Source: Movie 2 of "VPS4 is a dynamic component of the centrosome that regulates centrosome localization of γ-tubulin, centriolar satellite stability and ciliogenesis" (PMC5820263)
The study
The authors work mainly in cultured mouse NIH3T3 fibroblasts, kept in low glucose to enrich for non-dividing cells. They ask what VPS4, known for its role with ESCRT-III in remodelling membranes, does at the centrosome. One tool is VPS4-EQ, a mutant that cannot hydrolyse ATP.

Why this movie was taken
It is one of a pair comparing microtubule growth in cells expressing mCherry alone (control) or mCherry-VPS4-EQ. From the order in the text this is probably the VPS4-EQ cell, but the file's caption does not say so. Green is EB1-GFP, a protein that binds the growing plus ends of microtubules; the mCherry channel is not shown. Single panel, live spinning-disk confocal, about 24 h after transfection, one frame per second for about 1.5 min; the printed clock runs from 0 to about 80 s in the usable frames. The EB1 signal was Laplacian-filtered for visibility, according to the methods. Scale bar 10 µm.

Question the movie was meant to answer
Where in the cell do growing microtubule ends appear, and in which directions do they travel?

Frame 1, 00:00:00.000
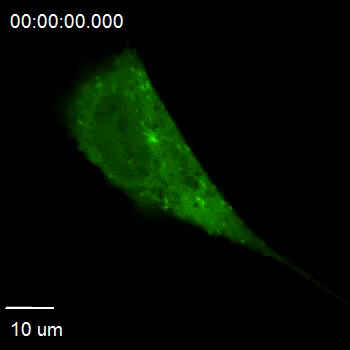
This fibroblast builds its microtubule array by adding tubulin at plus ends, and EB1-GFP reports that growth because EB1 binds the freshly added, GTP-rich stretch of lattice and leaves as it matures. Each growing end should therefore carry a short comet that vanishes when growth stops. In the textbook fibroblast, γ-tubulin complexes at the centrosome nucleate many microtubules, so comets stream outward from one point beside the nucleus. Unmanipulated 3T3 cells are less centralised: the centrosome supplies under 10% of growing ends, and about half the cells show no active centrosome (PMC6698575). The experiment asks how that pattern looks when VPS4 cannot hydrolyse ATP, a mutant known to lock ESCRT-III assemblies in place. This is probably the mutant cell, but nothing in this channel confirms it.

At the start, the cell is polarised, with a broad body tapering into a long, thin tail. EB1 is largely a diffuse cytoplasmic pool, dimmer in the oval nucleus and absent from small dark compartments that are probably vesicles or vacuoles. The strongest EB1 accumulation sits against the nucleus, on the side facing the straight margin and the tail, where a centrosome would be expected. That alone does not prove nucleation, since EB1 also binds centrosomes directly. Other spots and short streaks lie along the cell margins and near the tail base; they may be growing ends, but one frame cannot show their origin or direction.

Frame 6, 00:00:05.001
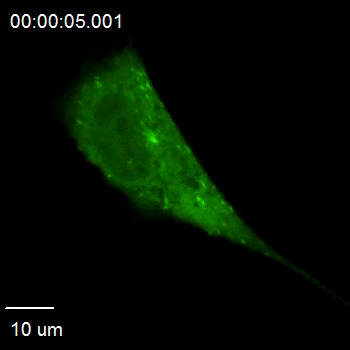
EB1 adds new spots in this cell over five seconds, but almost nothing fades, so this is not how live comets should look. About a fifth of the cell area brightens clearly in the first four seconds, while well under 1% dims, and even the diffuse pool only gains signal. The display therefore most likely keeps the brightest EB1 signal each place has shown, and a growing end should be read as a track that lengthens rather than a spot that moves.

On that reading, the marginal spots, the short streak on the side of the cell away from the tail, and the patches near the tail base may be growing ends that passed, paused ends, or EB1 held at fixed structures; their persistence cannot tell which. In 3T3 fibroblasts, ends commonly advance near 0.3 µm per second (PMC6698575), so a growing one should add 1 to 2 µm of track in this time. New spots do appear near the straight margin, beside the nucleus toward the blunt end, and at the edge of the perinuclear focus, but none draws a track long enough to give a direction. Five seconds is too short to conclude that centrosomal nucleation is low, or to blame VPS4-EQ.

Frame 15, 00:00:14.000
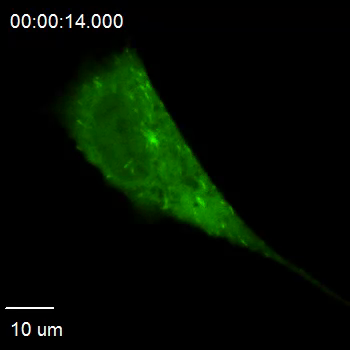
Two microtubules grow over the tail-facing half of the nucleus, the clearest sign so far of where plus ends are advancing. One EB1 track begins at about seven seconds and lengthens by a little over 1 µm; the other starts from a dot present at five seconds and, after ten seconds, extends toward the nearby margin to roughly 1.5 to 2 µm. Both lengthen in order along their length, at about 0.25 µm per second and away from the perinuclear focus, close to the usual rate of plus ends in 3T3 cells (PMC6698575). Directional growth at that speed fits polymerising ends better than EB1 spreading along old lattice or a filament tilting into the optical section. Interphase microtubules are cytoplasmic, so these probably lie just above or below the nuclear envelope.

The older parts of each track stay lit, as expected if the display accumulates signal. A shorter track near the straight margin also extends, toward the end of the cell opposite the tail. The perinuclear focus stays put and gains short rays, consistent with microtubules anchored at a centrosome, yet none can be followed outward in these nine seconds. The marginal and tail-base accumulations remain, which says little because lit places do not fade.

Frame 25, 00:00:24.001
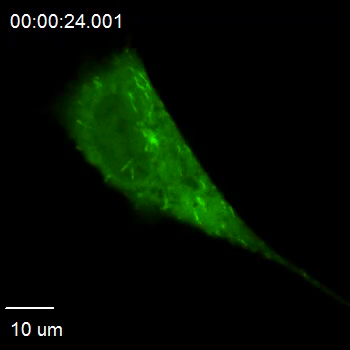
Growing microtubule ends now draw tracks at several sites, and most head away from the bright perinuclear focus, including at least one that starts at the focus itself. From about 15 to 19 seconds, a ray along its nuclear side lengthens tailward by about 1.3 µm at 0.3 µm per second, as centrosomal growth would. A second, more broken ray extends up to 2 µm along the nuclear edge, away from the tail.

Beside the nucleus, on its side away from the tail, a track lights first at its end nearer the focus and grows away from it, about 2 µm at just under 0.3 µm per second, until it meets a newly lit spot and forms a line about 4 µm long. Over the nucleus, one EB1 streak reaches nearly 3 µm by 20 seconds and its neighbour gains length toward the nuclear edge at 22 to 24 seconds. Near the tail base, a streak of over 2 µm fills tailward in about five seconds. A curved track about 2.5 µm long near the blunt end appears within three seconds, too fast for one ordinary end, so several ends or a filament entering focus may contribute. One margin track extends toward the tail, an exception to the outward rule.

Outward polarity means plus ends face the periphery; most tracks still begin micrometres from the focus, so nucleation there is not shown.

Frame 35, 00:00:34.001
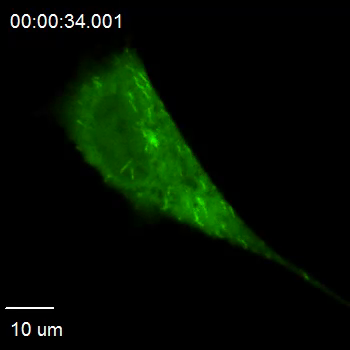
Microtubule growth, as EB1 reports it, now adds new marks mainly in the cell's outer regions, while the streaks over the nucleus have almost stopped lengthening. Near the tail base, a new segment about 1 µm long lights from its nucleus-facing end toward the older line by the cell margin between 28 and 31 seconds, so this end also travels tailward, at roughly 0.4 µm per second. Neighbouring tail-base streaks extend toward the tail as well. Within the thin tail, a faint mark brightens into a short streak, mostly between 28 and 34 seconds, and lengthens toward the tail's tip. Near the straight margin on the side away from the tail, streaks lengthen roughly parallel to the cell edge. Growing ends there may be guided by the cortex or by existing microtubules, but I cannot trace where they began.

The nuclear streaks stay lit through ten seconds of little extension, and no mark clearly disappears anywhere. EB1 normally leaves a stalled end within seconds, so these are tracks of past growth held by the display rather than live comets, and they say nothing about retention on the lattice. The perinuclear focus barely changes: no clear outward track is added, but growth retracing already lit paths would be hidden.

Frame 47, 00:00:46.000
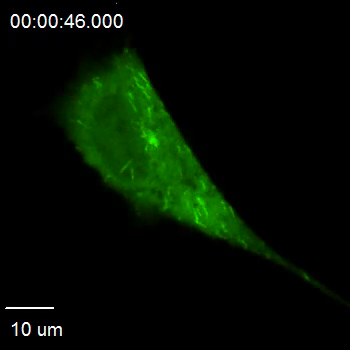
Microtubule growth continues as scattered short additions, without any long new track, over these twelve seconds. New EB1 marks still appear about once per second across the cell, slightly less often than before, but each adds little length. Between the two tail-base streaks, a short new mark lights near the end of the interval, and the neighbouring streak extends by under a micrometre toward the tail. Beside the perinuclear focus, small marks strengthen its rays on the nuclear side, mainly around 40 seconds, though none travels far enough to give a direction. One spot near the straight margin also brightens.

The paired streaks over the nucleus hold their length, at most 0.1 µm being added. At typical fibroblast speeds, a growing end would have covered roughly 2 to 5 µm, so these two microtubules have probably paused, shortened or left the optical section. Their persistence after stopping reflects accumulated signal, not EB1 abnormally retained on the lattice.

The modest change is a lower limit on growth. Because the display keeps the brightest past signal, new comets on lit paths, or ones dimmed by bleaching, would leave no mark. This interval therefore cannot distinguish centrosomal from non-centrosomal growth.

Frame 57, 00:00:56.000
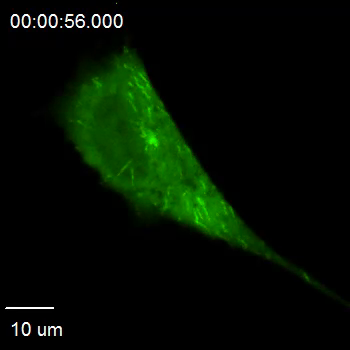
Microtubules over the nucleus appear to grow again: both EB1 streaks extend by a little under 1 µm toward the nearby cell margin, mainly after the first four seconds, while their older ends stay lit. Averaged over the interval that is about 0.1 µm per second, slow for a fibroblast plus end; a pause followed by regrowth, or a second end following the same track, could explain it.

Traced backward, the longer streak points almost at the perinuclear focus, as a centrosomal microtubule would, but about 6 µm between them carries no visible track. Its neighbour points several micrometres wide of the focus, so it could come from another site or be bent.

Short marks also appear near the end of the cell opposite the tail, and at least one of them lengthens by about 1 µm away from the nucleus, toward that end. At the tail base, short marks between the existing streaks extend tailward. Growing ends in both halves of the cell thus point outward, although none of these tracks begins at the focus. The focus itself brightens on its nuclear side but adds no clear outward track, so origins remain unresolved.

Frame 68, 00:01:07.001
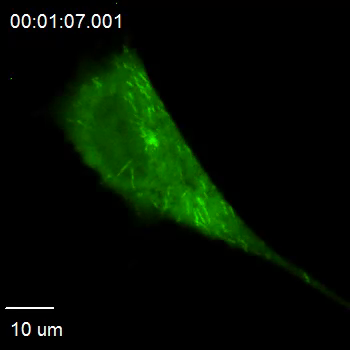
Microtubules keep growing toward the cell's outer parts, with no wave of ends leaving the perinuclear focus. The strongest new EB1 mark lies near the straight margin, level with the upper part of the nucleus: it lights from about 62 seconds and begins to extend along the edge toward the end of the cell opposite the tail. The shorter streak over the nucleus gains about 1 µm at its end nearest the cell margin, while its longer neighbour hardly changes. In the tail base, tracks of 1 to 1.5 µm extend tailward at about 0.2 µm per second, and EB1 also advances more slowly along the lower margin there, so some growth probably follows the cortex or older microtubules.

Between the focus and the end of the cell opposite the tail, a few short marks appear beside the nucleus, and the gap between the focus's rays and the streak beyond narrows slightly. Those pieces could belong to one centrosomal path, but no end can be followed along it.

An isolated speck outside the cell appears midway and then stays lit, as expected of a display that accumulates signal. Lasting streaks are therefore poor evidence that VPS4-EQ stabilises EB1 or microtubules.

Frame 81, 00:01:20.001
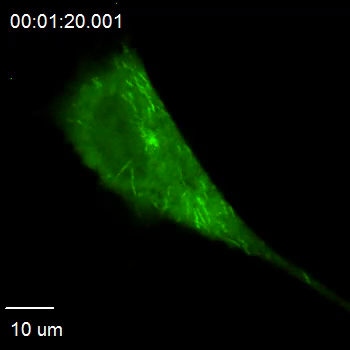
Microtubule growth continues at the cell's periphery, with two clear growing ends. Near the straight margin, an EB1 track lengthens along the edge toward the end of the cell opposite the tail, fast at first, near 0.25 µm per second until about 70 seconds, then slower, until it joins older marks into a longer edge-parallel streak. Over the nucleus, the formerly shorter streak gains about 1.3 µm in thirteen seconds, in steps, and now outreaches its neighbour, which hardly changes. That average, near 0.1 µm per second, suggests slow or intermittent growth. Its new segment bends slightly toward the tail, so projecting such streaks straight back is an unreliable guide to their origin.

EB1 also extends a track along the lower tail-base margin by about 1 µm into the start of the tail, while a thin line in the mid-body lengthens tailward.

The perinuclear focus adds no clear outward track. Visible growth is therefore scattered in where it starts but consistent in direction: ends travel away from the focus side, toward the tail or toward the opposite end, often along the cell's edges. Accumulated display could hide repeated centrosomal growth, and nothing in this cell alone ties the pattern to VPS4-EQ.

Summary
Fibroblast microtubules grow by adding tubulin at plus ends, which EB1-GFP marks. In this polarised cell, a strong EB1 focus beside the nucleus, probably the centrosome, was present at 0 s and stayed, gaining short rays; one grew outward by about 1.3 µm at 15 to 19 s. Two microtubules probably grew over the nucleus: EB1 tracks extended from 7 to 24 s, initially near 0.25 µm per second, paused until about 50 s and resumed. By 80 s they were roughly 4 and 5.5 µm long, the latter bent toward the tail. Other tracks appeared in the tail base from 14 s, in the tail by 34 s and along the straight margin throughout.

Places that brighten almost never dim, in this movie or its companion. The display therefore keeps past signal, so streaks are growth histories, not abnormally stable EB1. A drift of about 1 µm toward the curved margin blurs them slightly.

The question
The movie answers direction better than origin. Of 17 interior tracks whose order of lighting could be measured, 16 extended away from the focus: toward the tail, toward the opposite end, or over the nucleus toward the nearby margin. The companion movie, probably the control, gives 56 of 66, with similar speeds, about 0.25 to 0.35 µm per second. Plus ends thus face outward in both cells.

Most tracks begin micrometres from the focus. Only one to three measured tracks lay within 5 µm of it, against seven to eleven in the companion, whose focus builds a star of longer rays. But the companion also has more tracks overall, so the proportion near the focus is not clearly different. In unmanipulated 3T3 cells the centrosome supplies under 10% of growing ends and is often inactive (PMC6698575). First appearance is not proof of nucleation, repeated growth on lit paths is hidden, and with one cell each, and this cell's identity unconfirmed, VPS4-EQ cannot be blamed.

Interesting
The focus looks lopsided: rays accumulate toward the nucleus and away from the tail, while its tail side stays nearly free of tracks at 80 s. Centrosomal output may be asymmetric, but the brighter cytoplasm there could hide faint comets, and the companion's star also has a sparse flank. Confidence is moderate for the pattern and low for the cause. Volumetric imaging of unprocessed EB1 with a centriole marker, then nocodazole washout, would test it.

The nuclear streaks begin about 6 µm from the focus and extend in bursts. They could arise at Golgi or nuclear-envelope sites, or enter focus from a centrosomal path. Confidence in intermittent growth is moderate, and in origin low. Golgi and γ-tubulin markers, or centrosome ablation, would help.

Dark compartments near the tail base at 0 s could be swollen endosomes, which form when ATPase-defective VPS4 is overexpressed (PMC7820634). Confidence is low, since ordinary vacuoles look similar. Endosome markers and the mCherry channel, compared with the control, would decide.

